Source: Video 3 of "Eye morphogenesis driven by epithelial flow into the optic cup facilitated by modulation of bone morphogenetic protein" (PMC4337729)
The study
The authors film living zebrafish embryos as the two-layered optic vesicle (one layer facing the developing lens, one facing away from it) becomes the optic cup. They ask where the cells of the neuroretina and the retinal pigmented epithelium (RPE) come from, and test what BMP signalling does in the process.

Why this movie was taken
It is an untreated control showing the behaviour of individual nuclei. H2BGFP RNA, injected at the 1-8 cell stage, labels nuclei green in a mosaic way, so not every cell is seen. The embryo also carries rx2::GFPcaax, a membrane GFP in retinal stem and progenitor cells, in the same green. Single panel, dorsal view, 3D rendered from a time-lapse confocal/multiphoton stack. Red arrows, added by the authors, mark the border between future RPE and future neuroretina. Imaging starts at 16.5 hours post fertilization, one frame every 10 min. No clock or scale bar is visible in the first and last frames; the end time is not stated.

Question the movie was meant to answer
How do the cells on either side of the marked border behave, in position, shape and arrangement, while the optic cup forms?

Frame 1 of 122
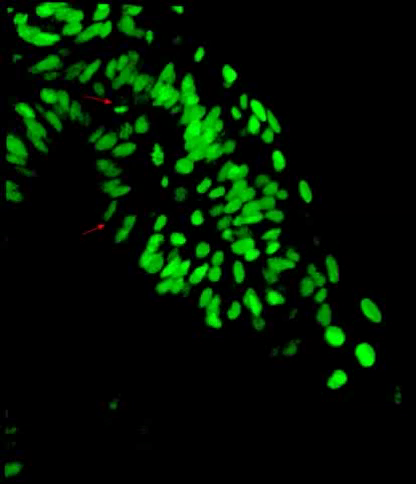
The optic vesicle is a flattened epithelial pouch from the forebrain, its two layers meeting at a rim with their apical surfaces facing a narrow lumen. Its lens-facing layer is fated for neuroretina; the lens-averted layer supplies the RPE and, according to earlier fish lineage work, further neuroretinal cells that move around the rim. Cup formation therefore requires bending, cell movement and divergent shapes: retinal progenitors become elongated and tightly packed, while RPE cells flatten and spread over the back of the eye. The movie tests this by following nuclei on both sides of the marked border; BMP is not manipulated here.

At 16.5 hpf, the eye is still a vesicle. Its nuclei form a broad, crowded mass with no cup or clear lens, and outlying elongated nuclei along the outer edge probably belong to surface ectoderm. Between the arrows, on the presumed brain-facing side, nuclei form a looser row but remain oval, much like their neighbours, so nuclear shape does not yet separate the fates. One ragged-edged nucleus may be entering division. H2BGFP dominates the signal, with no clear rx2-driven membrane outlines; because labelling is mosaic, gaps need not mean missing cells.

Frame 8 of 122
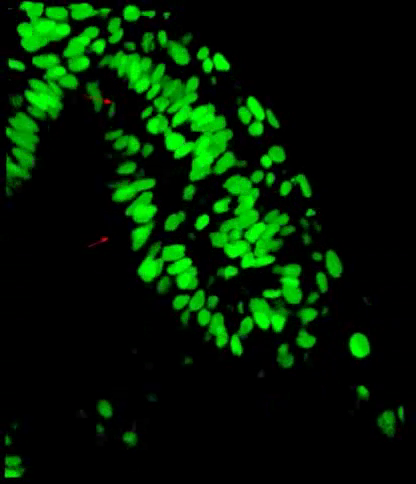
The optic vesicle is resolving into two ordered epithelial layers, but the future RPE has not yet flattened. Over about 50 min, lens-facing nuclei become a denser band of elongated nuclei lying side by side across the layer, as expected in a pseudostratified retinal epithelium. A nucleus-poor strip opens between the layers, probably the lumen plus adjacent apical cytoplasm as most nuclei sit basally; the few rounded nuclei left there could be progenitors near apical division, though no daughters can be followed.

Between the arrows, nuclei now form a fairly regular row, several elongated across the layer, indicating columnar cells rather than a spreading sheet. The row continues around the posterior rim into the lens-facing layer, offering a path for cells to move, but no nucleus can be traced around it. The marked stretch lengthens by about a tenth. The earlier ragged nucleus becomes compact and rounded in the next distinct frame, as a mitotic nucleus would, and then cannot be told from its neighbours, so it probably divides although its daughters are not seen.

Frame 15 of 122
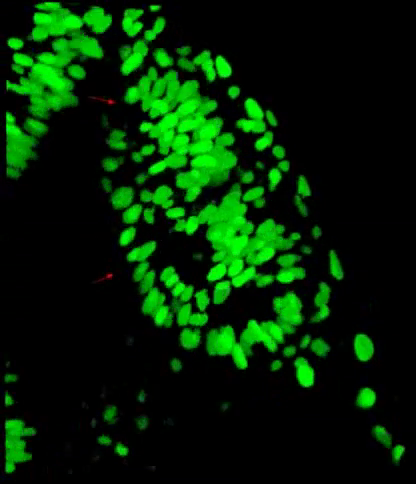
The future RPE is starting to occupy more of the back of the vesicle, apparently by spreading cells it already has. Over about 60 min the stretch between the arrows lengthens by roughly a quarter, mostly because its posterior border shifts toward the rim, while the number of labelled nuclei there stays near ten. The nuclei become more widely spaced and form a thinner row, but remain oval, so if spreading has begun, flattening is still at an early stage. Mosaic labelling and the authors' placement of the border limit this count.

Beyond the posterior arrow, nuclei stay closely packed and continue around the rim into the lens-facing layer, which is now crowded. Anteriorly the nucleus-poor strip largely fills. In a companion movie of this same eye, tracked nuclei that began beside the anterior border move into the retinal layer by this time, so early anterior rim entry probably contributes, along with nuclear movement and layer thickening. The strip persists posteriorly, and progenitors divide there: nuclei along the lumen turn ragged and condensed, and one is replaced within 10 min by two small parallel bars set apart from each other, as separating chromosomes would be.

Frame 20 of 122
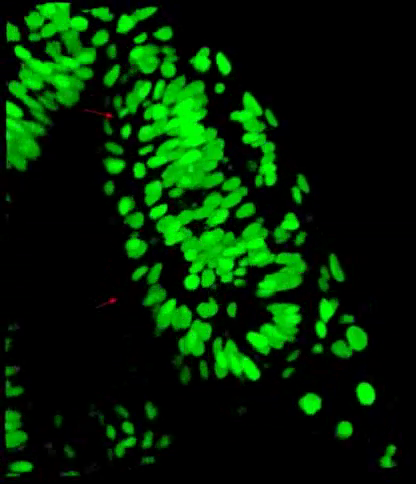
The posterior rim is organising into a curved, pseudostratified retinal epithelium while the future RPE spreads only a little further. Over about 40 min, nuclei around the bend and in the adjoining lens-facing layer become elongated side-by-side wedges, fanning around a nucleus-poor pocket, probably the lumen and surrounding apical cytoplasm. Such radial alignment suggests that cells crossing the bend keep an epithelial apical-basal arrangement, though no nucleus can be followed around it.

Between the arrows, roughly ten labelled nuclei now form a more open, mostly single-file row. The stretch lengthens by only about 6%, as both borders shift posteriorly, so spreading is slower than before, and rounded or oval nuclei still give no clear sign of flattening. Small rounded and bar-like nuclei appear briefly in the pocket, suggesting apical divisions, but chromosome separation cannot be resolved. Across a widening nucleus-poor gap, outer nuclei line up facing the retinal layer, probably in lens placode or surface ectoderm.

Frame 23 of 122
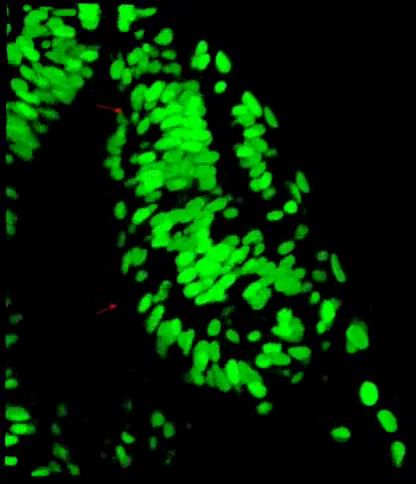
The future RPE gives its first hint of flattening: in the anterior half of the marked stretch, several nuclei now lie lengthwise along the layer in a thin row. That is the shape expected when cells shorten apicobasally and spread, but overlapping nuclei or a shift in depth could also narrow the row, so it needs to persist. The stretch lengthens only about 5% in 30 min, still with roughly ten labelled nuclei.

In the lens-facing layer, small rounded nuclei beside the pocket give way to elongated, obliquely aligned ones, consistent with retinal progenitors packing together and perhaps re-elongating after division. Two rounded nuclei in the pocket stay side by side, then become oval; they could be sisters, though no chromosome separation is seen. Their persistence means such nuclei are not all brief mitotic figures. Nuclei still line the rim continuously, but the fan on its lens side becomes less regular, and no crossing can be traced.

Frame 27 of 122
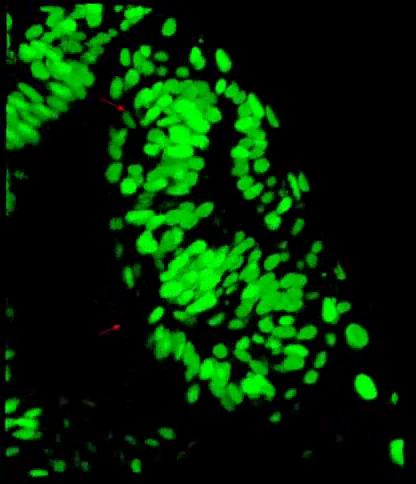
The future RPE keeps spreading, and flattening now reaches its posterior half. Over about 30 min the marked stretch lengthens by roughly 11%, almost entirely because its posterior border moves toward the rim while the anterior one holds still. About eight or nine labelled nuclei now cover it, in a mostly single-file row with wide spaces, so expansion shows no sign of needing new cells. A broad nuclear cluster in the posterior half gives way to a narrow nucleus lying along the layer, which supports flattening; the anterior row stays thin, but several of its nuclei look oval again, so the shape change is uneven. Loss of neighbours from the imaged depth could exaggerate the thinning.

Beyond the border, packed nuclei still line the bend. In the adjoining lens-facing layer, elongated nuclei first fan out, then merge into a broader oblique band as small nuclei crowd the pocket. Rim inflow, division or drift in depth could all contribute; no nucleus is seen completing the turn.

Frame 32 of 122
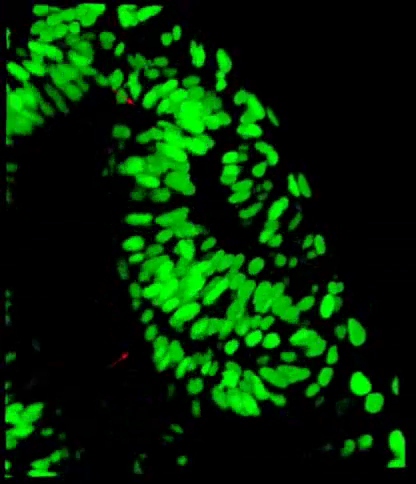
The future RPE is now clearly a thin, stretching sheet over the back of the eye. The marked stretch lengthens by about 16% in about 40 min, mainly through a steady advance of its posterior border toward the rim. Only about six or seven labelled nuclei can be assigned to it, several small and close against the retinal layer in the posterior half, so cell flattening and spreading still best explain the growth. Anteriorly the row fades to one distinct nucleus and faint traces; very flat cells or loss from the imaged depth could both do this.

Retinal nuclei come to lie nearly against this sheet, suggesting that the lumen is closing as the neuroretina thickens. Around the bend, nuclei briefly align as radial wedges, then crowd together, while the posterior pocket narrows around a few rounded, possibly apically dividing nuclei. This fits the rim folding inward behind the RPE front, but no nucleus can be followed through the turn.

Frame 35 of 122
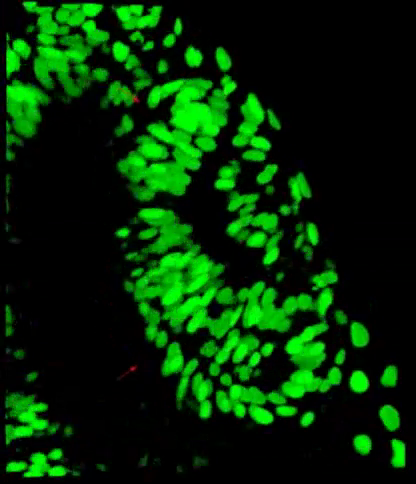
The RPE front keeps moving toward the posterior rim, and here the tissue seems to move with the authors' marker. The marked stretch lengthens by about 6% in 30 min, again mainly posteriorly, and a large nucleus beside the border shifts the same way, staying next to the arrow. Behind it, small, sparse nuclei still hug the retina and the anterior row remains almost bare, so the RPE stays thin without visibly adding nuclei.

Ahead of the front, the rim changes more. Its outer nuclei loosen from a clump into an arc around the bend, and those nearest the border become slender and lie steeply. These cells are probably rearranging as a continuous epithelium while the rim turns inward, although a shift in depth could contribute. The pocket reopens on the lens side, so its narrowing in the last note was not a lasting closure. Small nuclei still crowd its RPE side; no division or complete passage around the rim can be followed.

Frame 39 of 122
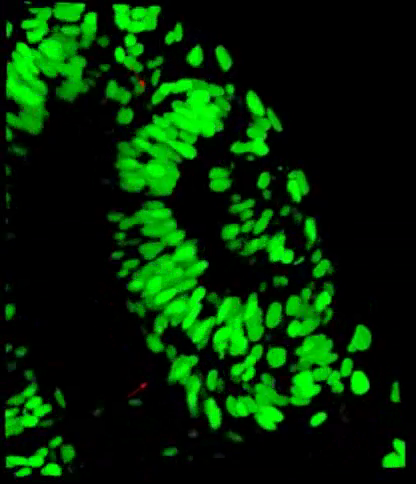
The future RPE now extends its coverage toward both rims. Over about 30 min the marked stretch lengthens by roughly 12%, with the anterior border advancing about as far as the posterior one after mostly holding still. Posteriorly, the large nucleus and the slender ones behind it shift with the border, which supports tissue movement; anteriorly, sparse labelling leaves the evidence largely to the arrow.

The RPE still gains no obvious nuclei. However, several small nuclei counted in it lie across the layer, parallel to the retinal nuclei, and may be retinal, so earlier RPE counts and the flattening inferred from them need caution.

The lens-facing layer bends further around the nucleus group that is probably the lens placode, its parallel nuclei suggesting that retinal progenitors stay columnar as the cup deepens. A rounded nucleus appears in the posterior pocket and persists without visible division. Nuclei still line the bend, but none is seen completing the turn.

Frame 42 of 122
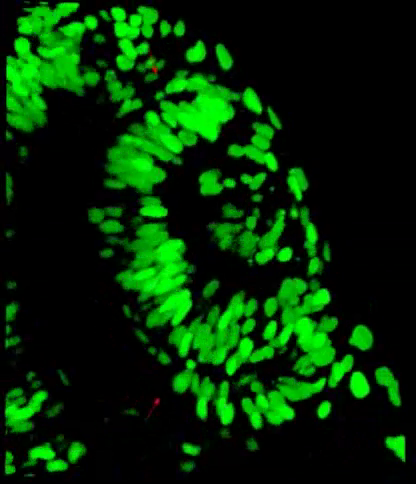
The future RPE keeps spreading toward both rims as the posterior rim resolves into two stacked layers. Over about 30 min the marked stretch lengthens by roughly 10%, shared almost equally between its borders, and the large nucleus beside the posterior border moves with the arrow. Just behind that border, a plumper oval nucleus gives way to a short line of small, slender nuclei lying along the retinal surface. These are better candidates for flattened RPE than the nuclei lying across the layer farther forward, which remain ambiguous, although loss of neighbours from the imaged depth could contribute.

Ahead of the border, outer nuclei stand as a row of upright, slender cells, separated from the crowded retinal nuclei by a narrow curved gap, probably the lumen and apical cytoplasm. So cells in the rim still look columnar while those just behind the border look flat, a sharp difference in shape. The rounded nucleus in the pocket can no longer be distinguished among oval ones, and no division is seen. No nucleus is seen completing the turn.

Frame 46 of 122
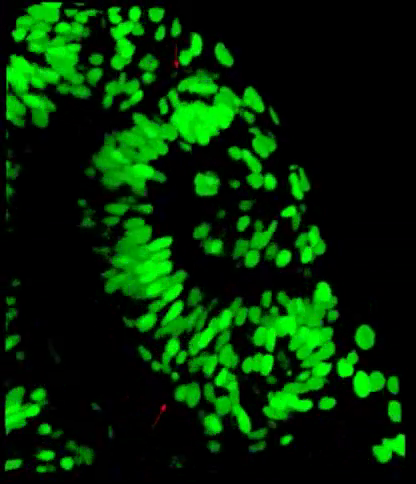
The RPE and posterior rim continue to move as one epithelium, with the anterior front now advancing more than the posterior one. Over about 30 min the marked stretch lengthens by roughly 8%. The small nuclei just behind the posterior border travel toward the rim, remaining close against the retinal surface. Their shared movement strengthens the case that they are spreading RPE cells, although some now look oval rather than flat. The large nucleus beside the border also keeps pace, but becomes two side-by-side profiles; division or separation of overlapping nuclei could explain this.

Ahead of the border, the upright row breaks up, and a chain of elongated nuclei bridges the former gap to the crowded retinal layer. On its lens side, nuclei ring a smaller pocket, probably residual lumen. Rim cells may be joining the retina here, but interkinetic nuclear movement or a depth shift could produce the same bridge, and no nucleus completes the turn.

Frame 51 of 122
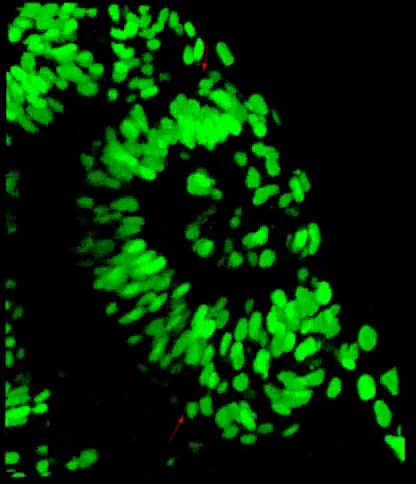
The posterior and anterior rims both appear to be folding into the neuroretina as the RPE spreads behind them. Over about 40 min the marked stretch lengthens by roughly 12%, somewhat more anteriorly. At the anterior rim, an outer band of nuclei separated from the retina by a narrow slit loses that slit, and the nuclei now slope into the crowded retinal mass. Those cells may be joining the retina as the border advances, though overlap in depth could look similar.

The pair beside the posterior border separates cleanly and keeps pace with it, with no mitotic figure seen. The small nuclei tracked behind that border fade to faint traces, as very flat RPE cells or loss from the imaged depth would explain. The nuclear bridge breaks up, so it gives no lasting evidence of rim entry. Nearer the lens, nuclei become separate, upright and elongated, suggesting that progenitors are aligning as columnar retina. None can be followed all the way around the bend.

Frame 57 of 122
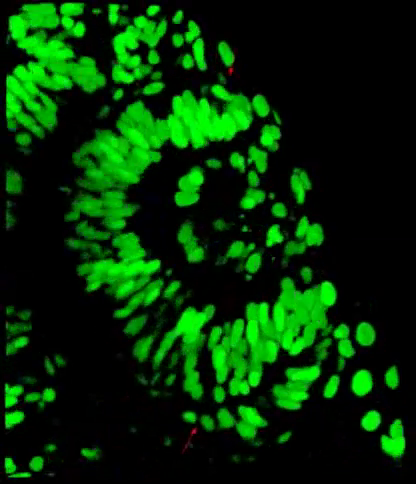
The posterior rim has sorted into two distinct tissues: a columnar neuroretina and a short outer row of cells not yet turned in. Over about 50 min the marked stretch lengthens by roughly a tenth, somewhat more anteriorly. Posteriorly, a small nucleus appears behind the tracked pair, and all three travel with the border in single file. The nuclei stacked at the bend advance only about half as far, so the outer row ahead of the border shortens, as expected if its cells are feeding into the retina.

Inside the bend, retinal nuclei become long, parallel columns. Small rounded nuclei gather at their outer, apical edge; one of them stays there unchanged for about 30 min, so not all are brief mitoses, but others come and go and some may be dividing. A nucleus-poor gap, probably lumen and apical cytoplasm, separates them from the outer row.

Anteriorly, small outer nuclei beside the border disappear as it approaches the rim, leaving a compact columnar retina. Entry into the retina or depth loss could explain this; no complete turn is traceable.

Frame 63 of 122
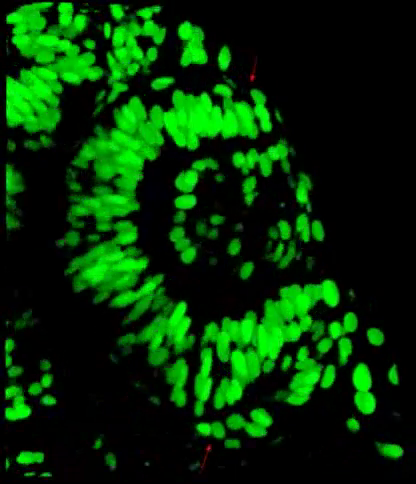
The anterior RPE front has almost reached the retinal margin, while a short outer row of cells still lies ahead of the posterior front. Over about 50 min the marked stretch lengthens by roughly 8%, shared about equally between its borders. Anteriorly, the border now sits beside a few nuclei at the tip of the columnar retina, leaving no clear outer row to turn in.

Posteriorly, the small tracked nuclei and the cluster ahead of them shift together toward the rim, while the nuclei stacked at the bend hardly advance but tilt more steeply toward the retina. The row shortens slightly, which fits continued feeding around the bend, yet none completes the turn. Small nuclei persist in the apical gap beside the stack.

Retinal nuclei nearest the lens line up into an oblique columnar band. The presumed lens nuclei increasingly ring a sparse centre, probably as the lens rounds up within the cup.

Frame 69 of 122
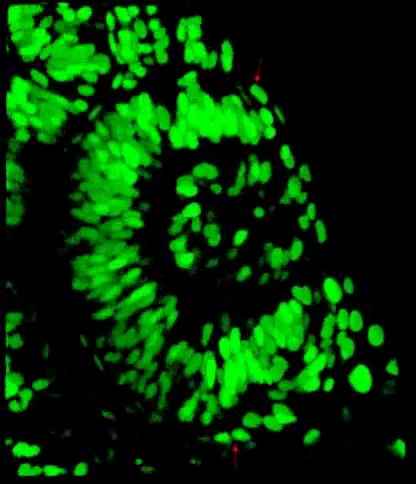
The two rims are now out of step: the anterior RPE front has nearly stopped, while the posterior front is still feeding cells toward the bend. Over about 50 min the marked stretch lengthens by only about 5%, almost all posteriorly. Anteriorly, a few nuclei curve around the retinal tip beside a nearly fixed border, suggesting that movement around this rim is nearly complete at the imaged depth.

Posteriorly, the small tracked nuclei and the cluster ahead of them advance together as a chain, closing on the stack at the bend, which moves much less. This coordinated advance supports movement as a connected sheet, yet no nucleus enters the retina traceably.

Inside the bend, retinal nuclei briefly gather into a radial bundle. One near the apical edge becomes teardrop-shaped, then more oval, possibly during interkinetic migration, though no division follows. Lens nuclei still ring a sparse centre, increasingly distinct from the overlying surface row.

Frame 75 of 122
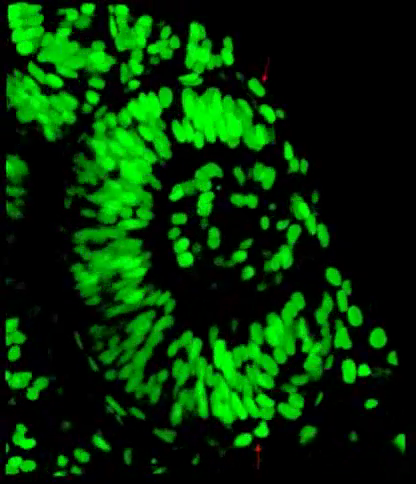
The posterior outer row begins to meet the neuroretina, while other outer nuclei still wait ahead of the RPE front. Over about 50 min the marked stretch lengthens by roughly 5 to 6%, mostly posteriorly. The small tracked nuclei advance with the border. Just ahead of them, the rear nucleus of the outer cluster first bridges to the columnar layer, then lies against it. This is what rim entry should look like, although overlap in depth could give the same picture and one contact does not show lasting incorporation. Neighbouring retinal nuclei fan out obliquely, and the apical gap narrows and breaks up.

Behind the border, several slender nuclei line the back of the retina, fitting flattened RPE, though some could be periocular mesenchyme. Anteriorly, the border barely moves; the nucleus beside the arrow keeps its place too, but lies at the outer surface and may belong to surrounding tissue, so it adds little to the case that this rim has finished.

A large nucleus outside the posterior rim elongates, then resolves into two, so it may have divided or been an overlapping pair.

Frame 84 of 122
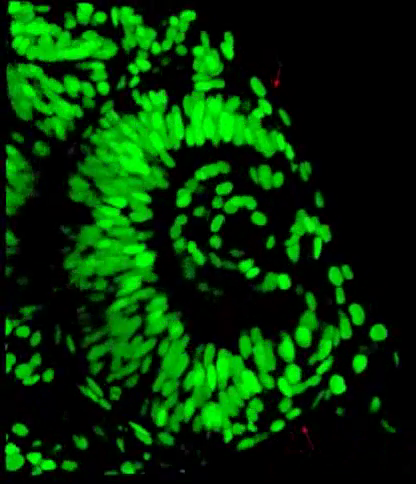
The posterior RPE front is now rounding the rim, with cells at its edge flattening as they go. Over about 80 min the marked stretch lengthens by roughly 10%, about three-quarters of it posteriorly in a steady advance. Just behind that border, a plump nucleus gives way to a long one lying along the retinal surface, while small oval nuclei keep pace with the arrow until it begins to pull ahead of them, as expected of a stretching sheet.

Ahead of the border, outer nuclei separate from the columnar layer and lie lengthwise along the bend, then partly bridge back to it, so the outer row is still waiting to turn in. Reversible contact could reflect overlap in depth, and no complete turn is traceable.

Anteriorly, the border advances slightly late on, past a nucleus that stays put and so probably belongs to surrounding tissue.

Lens nuclei now form roughly concentric arcs, probably as an outer layer and fibre core organise.

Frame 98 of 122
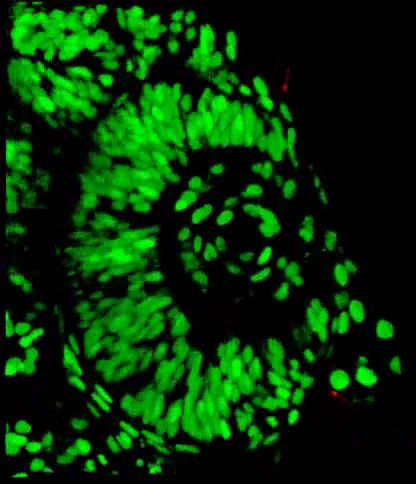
The posterior rim is finishing its inward turn. The outer row that lay lengthwise along the bend breaks up early. Its place is taken by a tapered retinal margin whose oval nuclei slope obliquely against the columnar layer. Unlike earlier contacts, this arrangement persists, so most rim cells at this depth have probably joined the neuroretina. No nucleus can be followed all the way in here, but in a companion movie of the same eye tracked outer-row nuclei round the bend into the margin during this time.

Over about 110 min the posterior border advances fairly steadily and the anterior one only slightly. Small oval nuclei that had kept pace with the posterior border lag behind it later, leaving its final position dependent on very flat or unlabelled cells and the authors' arrow. Slender nuclei now line the posterior back of the eye end to end, as expected of a stretched RPE, but doubled rows suggest that some are periocular mesenchyme.

The rim keeps dividing as it turns. Early on, a rounded nucleus just inside the bend becomes two smaller ones side by side; late on, among small nuclei gathering along the apical side, a compact nucleus is replaced by a tiny bar, as in mitosis.

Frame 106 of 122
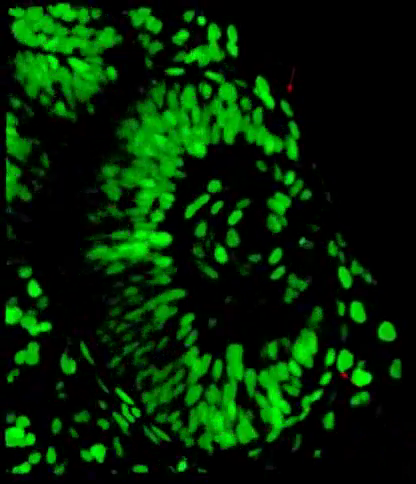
The posterior RPE front is closing around the retinal margin, and flattened cells now appear close behind it. Over about 70 min the posterior border moves a little farther toward the lens, mostly late, while the anterior one barely advances. Late on, small oval nuclei along the outer bend give way to a thin curved chain of elongated nuclei lying along the retinal surface almost to the border. The front therefore no longer rests on the arrow alone, as it did in the last note, though these nuclei cannot be matched one by one to those that lagged.

Just inside the chain, margin nuclei remain oblique and packed, which supports lasting incorporation into the neuroretina. Farther back, apical retinal nuclei become fainter and sparser rather abruptly, so a depth shift is likelier than cell loss. Between lens and surface, tiny nuclear fragments appear midway and then become less distinct, possibly from dying cells as the lens separates.

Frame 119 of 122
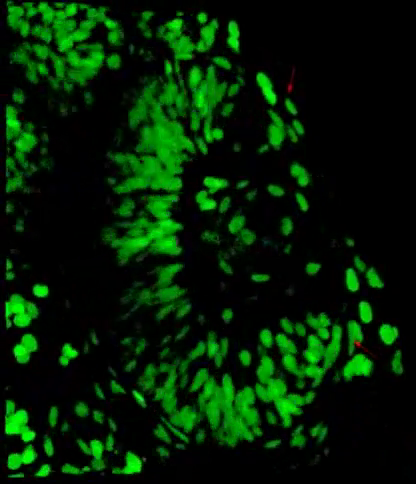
The posterior RPE front makes its last advance around the retinal margin, carried by strongly flattened cells. Over about 110 min the border moves farther toward the lens, then holds almost still for the last 50 min, while the anterior one stays put. Early on, elongated nuclei of the curved chain come to lie end to end beside the margin as a long, narrow rod, briefly resolving into two, and this keeps its place just inside the arrow. These are probably flat cells at or near the RPE edge, though outermost margin cells are possible. The chain farther back fades, so its cells either thinned further or left the imaged depth.

Inside the rod, margin nuclei pack into a blunt lip of small oval nuclei curling toward the lens, with none left outside to turn in, which supports completed rim entry here.

Late on, the anterior retina abruptly opens a gap as brain and lens nuclei rearrange too; a depth shift explains this better than tissue breaking apart.

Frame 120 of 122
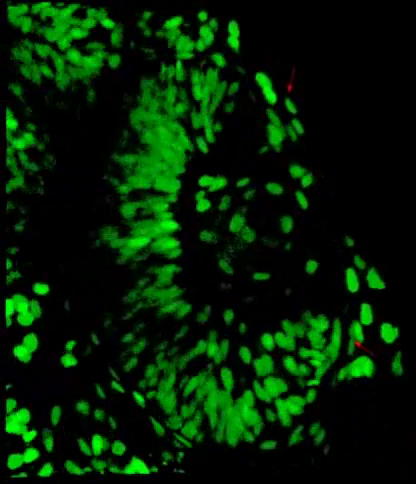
The optic cup holds its form over these 10 minutes, as expected if rim movement at this depth is complete or nearly so. Neither border advances, and the long flat nucleus beside the posterior margin keeps its place just inside the arrow, now looking continuous with small nuclei that trail along the outer bend. Its persistence makes a chance overlap less likely, but does not settle whether it belongs to the RPE edge or the outermost margin. Together with the stillness of the preceding 50 min or so, this suggests that the front has stopped rather than merely slowed.

Inside it, the blunt retinal lip stays packed, while a few of its nuclei become narrower and lie more obliquely. Elsewhere the retinal nuclei shift only slightly, which could be interkinetic movement or a small change in depth; no division is seen. Slender nuclei still lie along the back of the eye, consistent with flattened RPE or periocular mesenchyme.

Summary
The optic cup forms as one continuous epithelium changes shape differently on either side of a moving boundary. Future RPE cells thin and spread over the back of the eye; ahead of them, rim cells stay columnar and appear to turn into the neuroretina. Times count only the 100 different frames, because about every sixth frame repeats the one before, so the movie ends near 33 hpf.

At 16.5 hpf the eye is a vesicle, with similar oval nuclei on both sides of the border. By about 20 hpf (frame 27) the marked stretch has lengthened by roughly three-quarters, with sparser nuclei and the first flattening. By 22.7 hpf (frame 46) retinal nuclei form long columns curving around the presumed lens, and both borders are advancing. The anterior border has nearly stopped by about 26 hpf. Posteriorly, outer nuclei still lie along the bend at 28 hpf (frame 84), and by about 30 hpf (frame 98) a tapered retinal margin replaces them. By 33 hpf (frame 120) a blunt retinal lip curls toward the lens and neither border is advancing.

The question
The movie answers most of it. Behind the border, future RPE nuclei go from an oval row to sparse, slender nuclei lying along the retina (frames 1, 27, 75), while the borders move from the brain-facing side around both rims to near the lens (frames 46, 75, 120). Ahead of it, nuclei stay packed and elongated across the layer, and the outer row shortens as retinal columns fan out around the bend (frames 46 to 98). No nucleus can be followed through the whole turn here. A companion movie of the same eye fills that gap: nuclei tracked from beside both borders go into the retina and end at its anterior and posterior margins. Mosaic labelling, depth shifts and reliance on the authors' arrows still leave RPE counts and the exact border uncertain.

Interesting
1. The rims are out of step. The posterior border leads early, the anterior one advances little until about 21 hpf and nearly stops by 26 hpf, and the posterior continues to about 32 hpf. Yet in the companion tracks anterior nuclei enter the retina within about two hours, and posterior ones only round the bend between about 25 and 30 hpf. So the border and the cells ahead of it need not move together, and the posterior rim may simply have more cells and a longer path. I am fairly confident of the timing at this depth, less of the cause. Photoconverting both rims and tracking in full 3D would test it.

2. RPE coverage grows without obvious added nuclei, and small nuclei near the posterior border travel with it toward a slower stack at the bend (frames 57 to 69). Other zebrafish work finds that the RPE stretches by its own cytoskeleton with little proliferation (PMC8530511) and that rim cells migrate actively as a connected epithelium (PMC5380436), so both may contribute. I am moderately sure of the joint movement, unsure of the force. Laser cuts on either side of the border, with an RPE-specific membrane reporter, would help separate them.

3. Progenitors divide while the tissue turns: probable divisions appear beside the lumen (frames 12 to 14) and inside the posterior rim (frames 87 to 98), though another small apical nucleus sits unchanged for half an hour (around frame 57). A cup still forms in the study's aphidicolin-treated embryo, so division probably supplies cells rather than drives folding. Confidence is moderate; cell-cycle reporters with tracking in the rim would show whether cells divide before, during or after the turn.

